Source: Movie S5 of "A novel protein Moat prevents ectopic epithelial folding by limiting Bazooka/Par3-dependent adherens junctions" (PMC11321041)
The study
The authors ask how levels of contractile myosin and of adherens junctions shape epithelial folding on the ventral side of the gastrulating fly embryo, comparing wild type with mutants of a gene they call moat. Tissues compared include the ventral furrow and the ectodermal anterior midgut (ectoAMG), the most anterior part of the Snail-expressing zone.

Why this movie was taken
It is the wild-type ectoAMG recording, to be compared with wild-type ventral furrow and moat mutant ectoAMG. The file's own caption gives no genotype; this comes from the text. Three panels show the same field: left, Sqh::Cherry (myosin II light chain; contractile myosin is intense and pulsatile, inactive myosin diffuse in the cytoplasm); middle, ECad::GFP (adherens junctions as bright puncta, membranes as dim lines); right, merge (ECad green, Sqh magenta). Live confocal; anterior embryos were mounted tilted. About 30 s per frame, 0 to 11 min on the clock. Scale bar 20 µm. Whether frames are projections or single planes is not stated.

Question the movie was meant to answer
What do myosin and the apical outlines of ectoAMG cells do over this period in a wild-type embryo?

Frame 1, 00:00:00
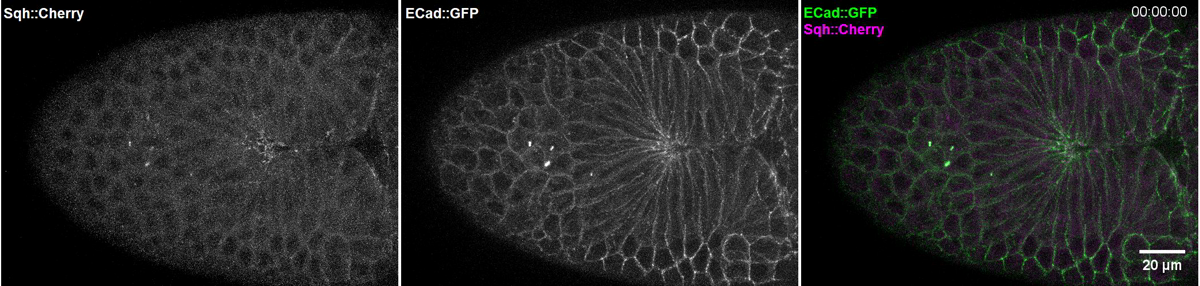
The ventral surface of a gastrulating fly embryo is a single epithelial sheet that folds when cells shrink their outer (apical) faces. In the ventral furrow, known work shows that Rho signalling activates apical myosin II in pulses [PMC7054018], and adherens junctions carry that pull from cell to cell, so the sheet bends inward. The ectoAMG, at the front of the Snail-expressing zone, is a second folding tissue. This wild-type recording asks whether its cells build similar contractile myosin and how their apical outlines respond, as the baseline for moat mutants.

At time zero folding is already under way. Cells converge on a small focus on the ventral midline of the head. Behind it a seam, probably the already closed ventral furrow, leads to a wide opening with myosin- and E-cadherin-lined arms, probably the cephalic furrow crossing the midline. The focus is therefore the advancing front of the fold: the early ectoAMG pit, the last open part of the ventral furrow, or both. E-cadherin-labelled membranes run to it as dim, long radial lines, which suggests the cells lean in and are cut lengthwise, though stretching of their surfaces could contribute. Myosin forms a small mesh there, where E-cadherin puncta also crowd, so contractile apices probably gather at the focus. More anterior cells stay polygonal, with diffuse myosin around dark nuclei, hence mostly inactive at this depth. One swollen, round cell in the flanking ectoderm is probably entering mitosis.

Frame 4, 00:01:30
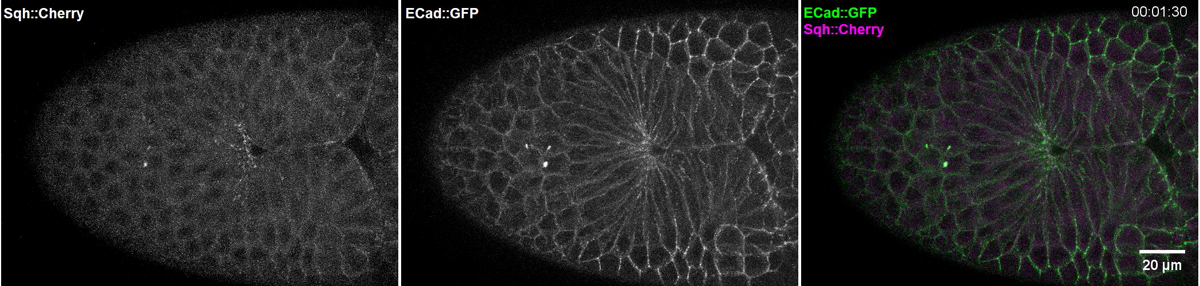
The fold is advancing quickly toward the head as its pit deepens, and contractile apices line the pit's anterior wall. Myosin in the compact mesh brightens over the first minute, then thins into a short arc of patches. Just behind it, a slit lacking both markers widens into a small opening, probably the extracellular lumen. This supports the earlier reading that the radial E-cadherin lines belong to cells leaning into an invagination. Membranes still fan into this arc, with junction puncta crowded at their inner ends, as expected if junctions tether the contractile apices.

The pit travels about 11 µm headward in 90 s, roughly three times as far as the probable cephalic furrow opening behind it, while the embryo's tip stays put. The midline seam between the two therefore lengthens, as a fold closing from back to front would make it. Midline tissue may also be drawn or pushed forward, or a tilted fold may be crossing the imaging plane at a new level. Myosin stays diffuse in anterior cells, which remain polygonal, so strong contractility has not visibly spread to them.

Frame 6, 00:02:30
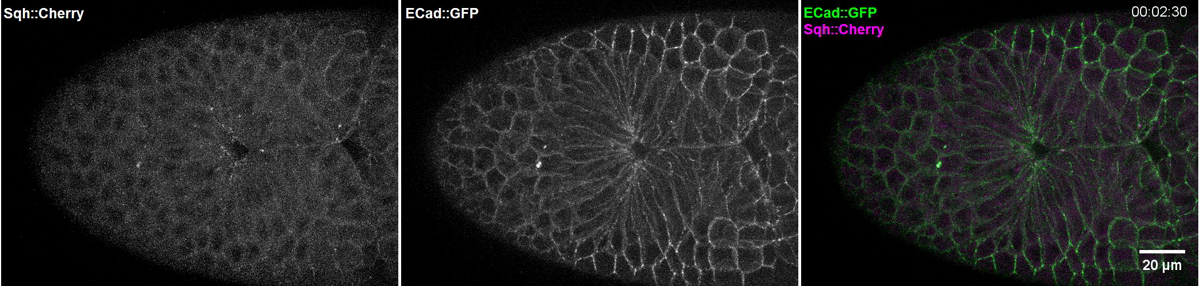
The ectoAMG pit is opening and advancing toward the head. Its lumen has widened steadily, with converging cell ends now all around it, including cells behind it whose membranes curve toward the opening. The pit moves forward by roughly 8 µm, more than either the anterior cells or the junction of tissue edges behind it, so the midline seam lengthens while the anterior zone shortens. Contractile anterior apices could be pulling more tissue inward, with cells behind being drawn or pushed along, but a slanted pit crossing the imaging plane could give the same apparent movement.

Myosin has thinned from an arc to a few patches and spots along the rim, while E-cadherin-rich cell ends still crowd there. Motor activity may have fallen between pulses, or the most contractile apices may have sunk below this plane; these frames cannot separate the two. Anterior cells still show only diffuse myosin and polygonal outlines. The swollen flanking cell remains round, with no clear division yet.

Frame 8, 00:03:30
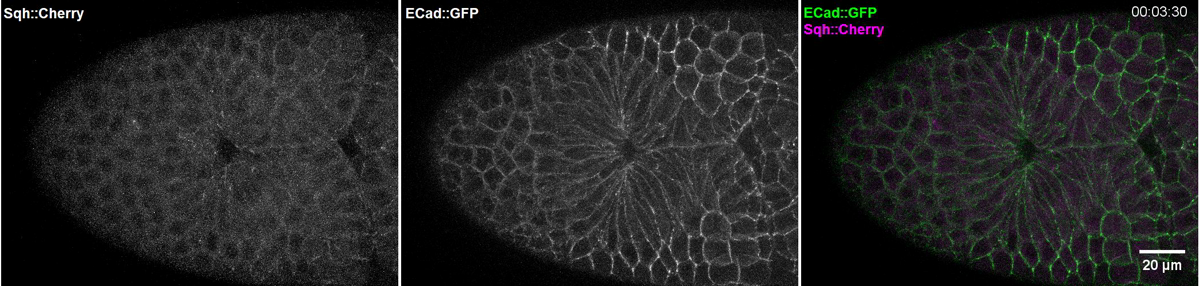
The ectoAMG keeps folding around its pit, which opens wider while its headward travel slows, to about 6 µm compared with roughly 8 µm in the previous interval. Its lumen nearly doubles in area, growing mostly across the midline, from about 7 to 11 µm. The round ectodermal cell beside the fold shifts forward too, by about 3 µm, while the embryo's tip stays put. This favours some real tissue movement over a slanted pit simply crossing the imaging plane, though the pit outruns its neighbour, so that or headward closure of the fold may still contribute. The seam's rear end advances less, so the seam keeps lengthening.

More cells behind and beside the pit now send long, curved E-cadherin-labelled membranes toward the lumen. They are probably tilting or stretching as their neighbours go in.

Myosin at the rim dwindles further to small, shifting spots, with no strong patch returning. Either the contractile apices have sunk below this plane or their myosin has switched off; one minute without recovery does not separate the two. Anterior cells keep diffuse myosin and polygonal outlines, and the round flanking cell has not divided.

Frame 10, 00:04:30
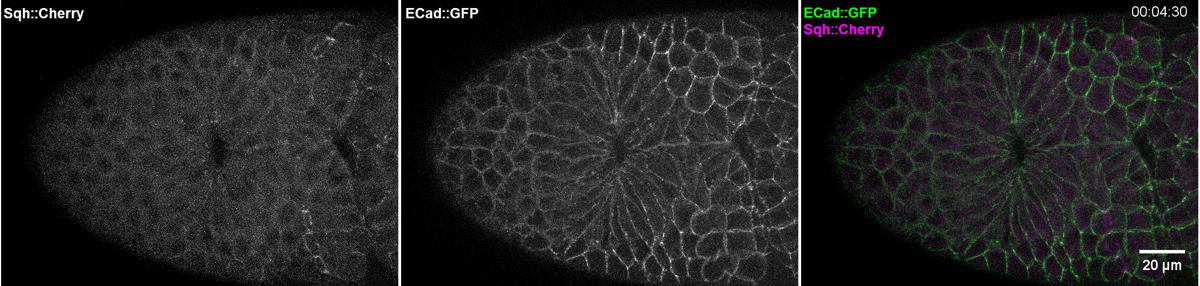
The clearest new activity is outside the ectoAMG, where rounded ectodermal cells on both flanks begin to cleave. The swollen cell seen since the start now carries a myosin band across its middle, and its E-cadherin outline indents there. At least two cells lined up beside it show similar bands, and matching segments appear across rounded cells on the other flank. Myosin assembling across round cells within a minute, with the outline pinching at the band, is what cytokinetic rings would do, so these are most probably synchronous divisions of a mitotic domain. No division is complete yet.

The ectoAMG is still folding. Its pit moves headward about another 4 µm, more slowly than in the last interval, and changes from a broad diamond to a slit lying across the midline. The lumen shortens along the head–tail axis but lengthens across it, to about 14 µm, so its area hardly changes: the pit is being reshaped rather than closed. Tissue behind may be crowding it against the anterior cells, although a changing cut through a tilted fold could do the same. Rim myosin flickers and stays weak. Anterior cells still show only diffuse myosin, so the flank signal has not spread from the pit.

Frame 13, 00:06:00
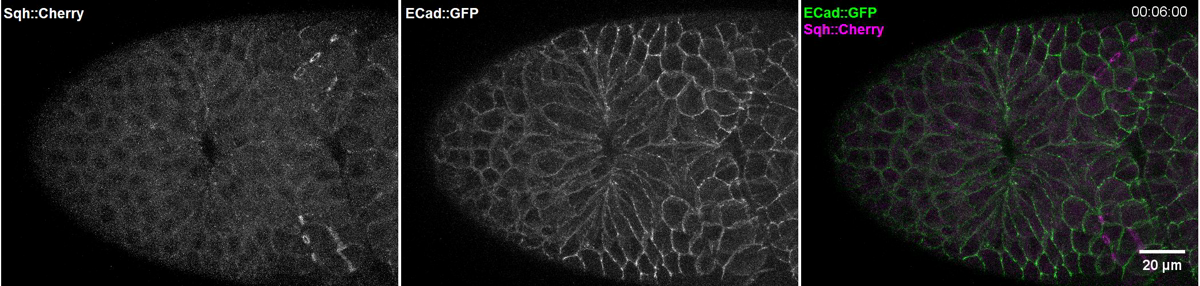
The rounded ectodermal cells flanking the fold are dividing. Myosin bordering the ectoAMG on both sides now resolves into a row of closed ovals, and on one flank two ovals shrink steadily from about 10 µm to 4 µm long within 90 s, brightening as they close. That is how cytokinetic rings tighten, and several cells do so together, as expected in a mitotic domain. The cell that has been swollen since the start pinches into two lobes across its ring. At the end, a longer myosin band crosses the next row of rounded cells just behind them, probably the next furrows. Apical constriction is less likely because the cells around the rings stay broad.

The ectoAMG keeps folding, but more slowly: its pit moves headward only about 4 µm in 90 s, with the slit little changed. Long E-cadherin-labelled membranes still converge on it. Rim myosin remains faint, and anterior cells show only diffuse myosin, so the strongest visible contractility now serves division outside the fold.

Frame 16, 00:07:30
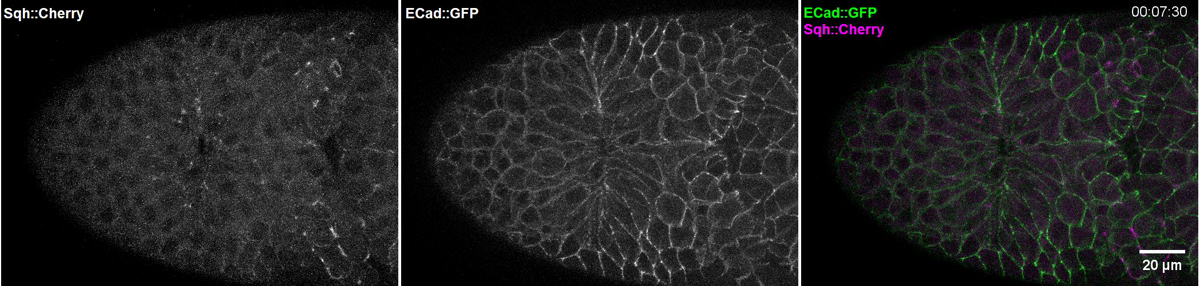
The ectoAMG is drawing its pit closed, and contractile myosin is visible there again. The lumen shrinks from about 13 to 7 µm across the midline while moving another 3 µm or so headward, so closure now outpaces forward travel. From 6:30 myosin lights up first as a thin streak beside the lumen, in line with the E-cadherin-rich seam where cell ends converge, and then as clustered patches beside and just ahead of it. These patches change within 30 s, as pulses would. Some are as bright as the early mesh, but together they cover only about half its area and are scattered rather than joined. Fresh activation, or active apices newly carried into this plane, are both possible. Cells near the tip still show only diffuse myosin.

In the flanking ectoderm, the ovals collapse to spots and fade, a second one just behind closes within about 60 s, and a larger new ring appears further back. This strengthens the cytokinesis reading, with divisions staggered by a minute or two.

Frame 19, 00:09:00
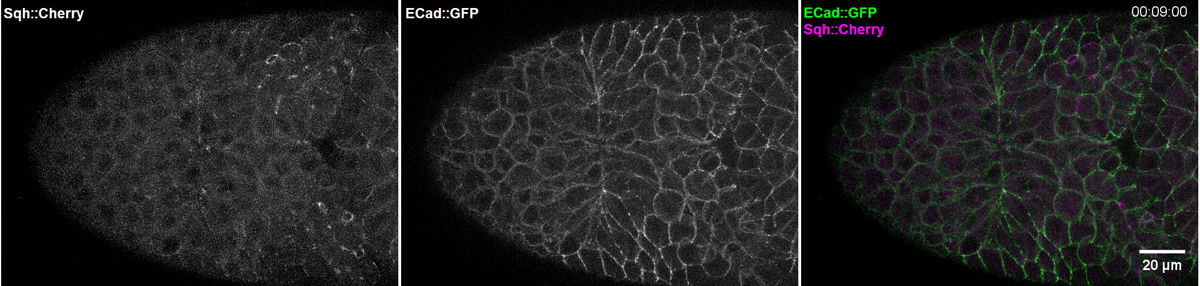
The ectoAMG has largely closed its pit at this level, and its headward travel has nearly stopped. The lumen shrinks to nothing resolvable by 9:00, and the opposing cell ends now meet along a nearly continuous E-cadherin-lined seam running across the midline, with long membranes still fanning into it. Myosin first lines up as spots along this seam at 8:00, then fades to a few weak points within a minute. Either a brief contractile episode ended as the walls met, or the contractile apices sank below this plane. Closed walls do not show that folding has finished deeper down.

Division in the flanking ectoderm advances headward. On one flank a new myosin oval, well ahead of the earlier rings, tightens from about 8 to 6 µm and brightens, while a larger one forms just behind it. Short bands appear closer to the midline, probably rings seen edge-on. Anterior cells remain polygonal or rounded with diffuse myosin, so no comparable contractility reaches them here.

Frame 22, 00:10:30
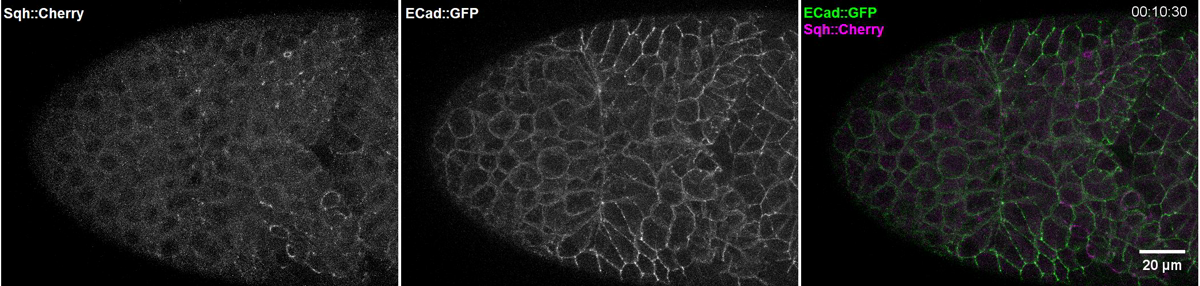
The ectoAMG fold has settled at this level. The seam of opposed cell ends stays closed and no longer moves headward. The two brightest E-cadherin convergence points along it drift apart toward the flanks, from about 41 to 49 µm, while the midline stretch between them stays dim. Central apices have probably sunk deeper as more lateral cells are drawn into the seam, though a small focus shift could contribute. Only weak, changing myosin spots mark the seam, so no contractile mesh re-forms in this plane.

Staggered division continues beside the fold. On one flank, the larger oval noted at 9:00 tightens from roughly 9 µm at 9:30 to 3–4 µm a minute later. On the other, an older ring collapses and disappears, then new arcs around rounded cells become ovals of about 8 µm, as a fresh set of cytokinetic rings would. Several cells ahead of the seam round up, and diffuse myosin partly fills the dark nuclear area in at least two of them. The swollen flanking cells looked like this before they cleaved, so these cells are probably entering mitosis too, but none shows a myosin ring.

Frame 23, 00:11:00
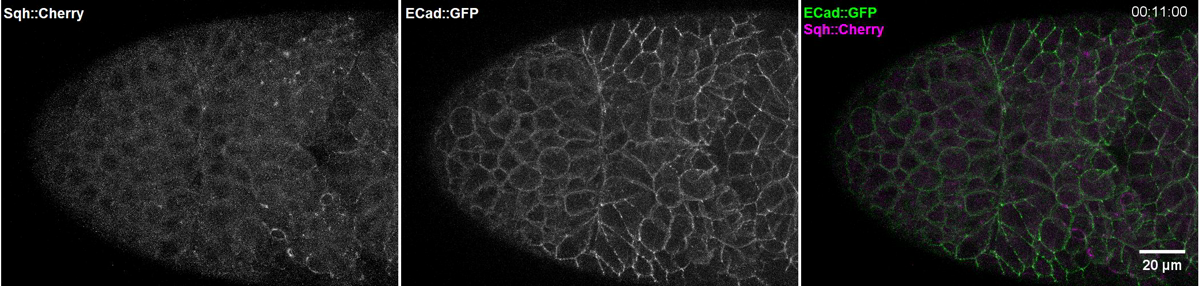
The ectoAMG has stopped changing visibly at this level, while the dividing ectoderm beside it keeps contracting. The E-cadherin-lined seam stays closed and in place with long membranes fanning into it, and only faint myosin spots mark it. Anterior cells keep diffuse myosin and broad outlines.

On one flank, the newest rings behave as cytokinesis predicts: two ovals tighten from about 8 µm to 6 and 6.5 µm in 30 s, and a smaller arc beside them closes into a compact, brighter ring about 4 µm long. On the other flank, the small ring seen at 10:30 is gone, probably having finished closing.

Overall, contractile ectoAMG myosin was seen mainly as the early mesh and a brief return near closure, while the cells converged on a pit that moved headward and shut. Because their apices probably lie deeper, this plane cannot show how far they constricted or whether they remain contractile.

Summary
In the fly gastrula, Rho-activated apical myosin pulls on adherens junctions to bend the sheet. At 0:00 a small contractile myosin mesh sits where cells converge on the ventral midline of the head, amid crowded E-cadherin puncta; a seam joins it to a probable cephalic furrow opening behind. The mesh peaks within the first minute, thins to an arc and then spots by 2:30, and is almost gone from 3:30 to 5:30, while a lumen opens, ringed by long E-cadherin-labelled membranes. The pit travels roughly 36 µm headward by 8:00, 11 µm of it in the first 90 s, then slowing, while the embryo's tip stays put. The lumen keeps widening to 3:30, becomes a transverse slit around 4:30 and closes into an E-cadherin-lined seam by 9:00. Scattered myosin patches return at 6:30–8:00, at about half the early mesh's area, then fade. To 11:00 the seam stays in place as its brightest convergence points spread toward the flanks. Cells ahead of the pit keep diffuse myosin, are polygonal at first, and several later round up. From about 4:30 the strongest myosin lies in flanking ectoderm, in cytokinetic rings that pinch rounded cells.

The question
The movie answers it partly. Contractile myosin is clear but small and brief: a mesh at 0:00–1:30, scattered rim spots at 2:30, a weak return at 6:30–8:00, and little by 9:00 and 11:00. Outlines converge radially on the pit (0:00–6:00), then on a closed seam (9:00–11:00). More anterior cells show neither contractile myosin nor obvious shrinkage. Two other movies of the study sharpen this, though their display scaling may differ. In the wild-type ventral furrow (Movie S4) contractile myosin forms a long midline band, several times the area seen here. In Movie S6, whose moat ectoAMG identity I infer from the movie order, cells just ahead of a similarly placed opening build a bright mesh lasting about ten minutes; wild-type cells in that place do not. Two limits matter. Folding apices may leave this plane, so lost myosin may mean depth or inactivation, and long membranes may be lateral faces rather than apical outlines. No marker bounds the ectoAMG here either. The study's Movie S2 labels a similarly placed convergence point as ectoAMG, but Movie S4 ends with the same mesh, seam and opening, so the early mesh may belong partly to the ventral furrow's front end, with quieter ectoAMG cells ahead.

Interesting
First, the pit advances headward after its visible mesh thins (2:30–6:00). Tissue behind may push it, hidden apices may pull, or the fold may simply close from back to front. The movement is fairly certain, its cause is not. Laser cuts behind or ahead of the pit, with volumetric tracking, would distinguish these.

Second, a point-like convergence becomes a transverse seam (0:00 versus 9:00–11:00). Contraction or tissue compression may be stronger along the head–tail axis than across it. I am confident of the shape change at this level, but a tilted fold could contribute. Light-sheet reconstruction and directional laser cuts would test it.

Third, flanking cells divide in a staggered sequence while the fold closes, and cells ahead of the seam round by 9:00–11:00. Cytokinesis is well supported by shrinking myosin rings across pinching cells; mitotic entry ahead is a guess, helped by nuclear areas that fill with diffuse myosin. Known work shows that rounding cells in mitotic domains expand apically and compress their neighbours [PMC12527948], so division could crowd the fold or help shut it, or else limit constriction. A histone marker would confirm mitosis, and a *string* mutant, which blocks these divisions, would show whether closure depends on them.

